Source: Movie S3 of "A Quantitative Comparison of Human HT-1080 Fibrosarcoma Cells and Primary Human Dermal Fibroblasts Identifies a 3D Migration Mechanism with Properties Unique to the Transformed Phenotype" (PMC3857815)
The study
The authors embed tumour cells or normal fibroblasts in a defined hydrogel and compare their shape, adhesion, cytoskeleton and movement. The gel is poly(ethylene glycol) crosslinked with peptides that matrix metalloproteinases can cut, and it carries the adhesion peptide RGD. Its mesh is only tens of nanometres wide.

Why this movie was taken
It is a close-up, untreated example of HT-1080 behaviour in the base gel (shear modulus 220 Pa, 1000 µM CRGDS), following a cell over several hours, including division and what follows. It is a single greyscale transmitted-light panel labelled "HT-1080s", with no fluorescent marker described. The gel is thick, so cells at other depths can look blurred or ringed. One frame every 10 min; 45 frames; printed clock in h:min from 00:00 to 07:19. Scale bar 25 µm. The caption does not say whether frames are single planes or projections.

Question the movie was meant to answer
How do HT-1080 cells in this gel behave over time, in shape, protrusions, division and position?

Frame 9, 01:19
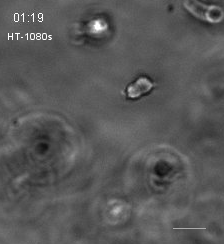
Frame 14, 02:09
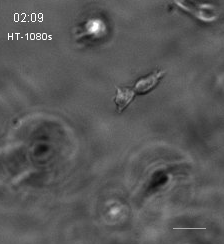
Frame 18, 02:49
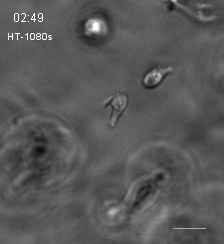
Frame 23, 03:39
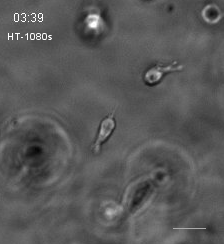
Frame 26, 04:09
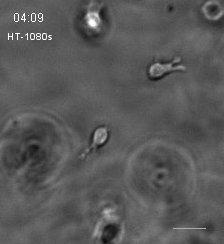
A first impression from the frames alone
Sisters stay joined about two hours after cleavage, then part under tension with inner-end recoil. Seen: the link narrows to a thread by 02:39 and is gone at 02:49. The inner ends spring back to leave a gap of about 16 µm, while the outer tips barely move. Inference: each sister was anchored in the gel at its outer end and the bridge carried load. Traction may therefore end cytokinesis in 3D, or abscission may release a stretched bridge. Established work supports traction rupture in fibroblasts and tension-delayed abscission in HeLa, so the direction of the effect in a degradable 3D gel is open.

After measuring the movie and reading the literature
Tumour sister cell recoils when division bridge parts
In one filmed tumour-cell division in a soft gel, the two daughters stayed joined for about two hours while moving apart, and when the thread parted one daughter's facing end pulled back further than at any later measured step while the other's retreat was within its normal crawling range.

What could not be tested comes first. The movie has no force markers, no midbody or ESCRT label, ten-minute frames and one division. It cannot say what cut the bridge.

What is seen: a round HT-1080 cell cleaves at 00:39. Both daughters push protrusions outward, the waist thins to a thread by 02:29-02:39, and it is gone at 02:49. They were joined for about 130 minutes. The gap jumps from 2 to about 16 µm (13.7-16.9 over thresholds) with drift below 0.4 µm. The outer tips did not stand still; they advanced about 2-3 µm.

Is this recoil or ordinary crawling? I compared the step with later steps of the same ends. The upper sister's inner end moved 7-8 µm and then stayed within about 3 µm for 50 minutes. None of its later steps came close (0 of 18, maximum 3.3 µm; 0 of 20, maximum 4.9 µm at a second threshold). The lower sister's step, about 6 µm, is within its later range (2 of 22 steps as large). Shortening is no firm proof: 5 of the lower sister's 22 later steps shorten by as much, and the upper sister's shortening changes from 5.9 to 0.6 µm with threshold. So recoil is supported in 1 of 2 sisters, in 1 event. The paper's Figure 3B shows contraction with simultaneous front extension as normal migration of an HT-1080 from this movie, a real alternative.

I think the bridge was probably loaded when it parted (inferred, about 0.65). Anchoring of the outer ends is also inferred. Regulated scission fits an ordinary two-hour delay (general knowledge), but rupture is not excluded.

Elsewhere, a fibroblast division (S16) goes from joined to widely parted within one 15-minute frame; a melanoma division (S13) shows no clear recoil. That is 1 of 2, in other cell types. No other HT-1080 division could be scored.

The paper prints this sequence in Figure S9F and uses other stages in Figures 3B and 5A. In the passages read it does not discuss bridge tension, recoil or duration. Nearest known work is traction rupture in re-plated human fibroblasts (PMC5823655), with measured bridge tension and laser recoil in HeLa (PMC9730121). What remains new is a single spontaneous example in a synthetic 3D gel. It is a modest illustration, worth faster imaging, not a new mechanism.

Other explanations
1. Bridge cut without much tension, then ordinary active rear contraction. For: A's step and shortening are within its later range; the paper describes simultaneous body contraction and front extension in migrating HT-1080s (Figure 3B). Against: B's step exceeds all its later ones and then stops. Probability about 0.25-0.3.

2. Traction rupture without regulated scission. For: cells move apart, known in re-plated fibroblasts. Against: no marker or force data, ordinary delay. About 0.2 as the cutting mechanism.

3. An unseen load-bearing strand remains. Against: signal lost and gap grows to 34 µm. For: fine rear thread on A in frames 20-23, not seen to reach B; cell contrast changes with focus. About 0.05.

4. Artefact of drift, splice or threshold. The gap is not; how it divides between the two ends is partly threshold-dependent. Below 0.02 for the gap.

5. Fragmentation (IMMP) rather than division. Against: spherical stage, median furrow, similar daughters, presented as a division by the authors; IMMP stills in Figure S11 lack rounding. Below 0.03.

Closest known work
Nearest: PMC5823655 (opened, passages). Human BJ fibroblasts held in suspension then re-plated are parted by migration traction rupturing the bridge without ESCRT, more often on stiff than soft fibronectin. Same: daughters crawling apart stretch a bridge until it parts. Differs: 2D, normal cells, midbody already dissolved, mechanism tested.

PMC9730121 (review, opened, passages): daughter traction puts nN tension on HeLa bridges; laser-cut bridges recoil; tension delays ESCRT-III; rupture discussed for fibroblasts. Differs: 2D, induced cut.

PMC4872764 (opened, passages): HT-1080 in 3D collagen; matrix deformation falls in mitosis and rises after cytokinesis; it cites 3T3 cells pulling on fibrin while dividing. The passages read do not report bridge recoil.

PMC7142149 (opened, passages): Cep55-null fibroblasts divide on soft substrates, so mechanical cues are not essential there.

PMC4571092 and PMC7887597: search abstracts only, not opened.

Left as new: one spontaneous parting in a synthetic 3D gel with an outlying one-sided retraction.

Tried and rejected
Splice and duplication, drift, residual strand: none explains the gap. Control for ordinary rear steps: supported recoil for B, came out against it for A. Cell shortening as independent proof: dropped, threshold-dependent and not rare later. Neck thinning rate: dropped, frames 11-15 are mis-split by bright and dark edges. More HT-1080 divisions in S4 and S15: none resolvable in sampled frames. S13 melanoma: small gap between frames 37 and 38, rounded daughters, no clear recoil, but 30 min frames. Last literature search refused at the limit, so absence from print is not fully tested.

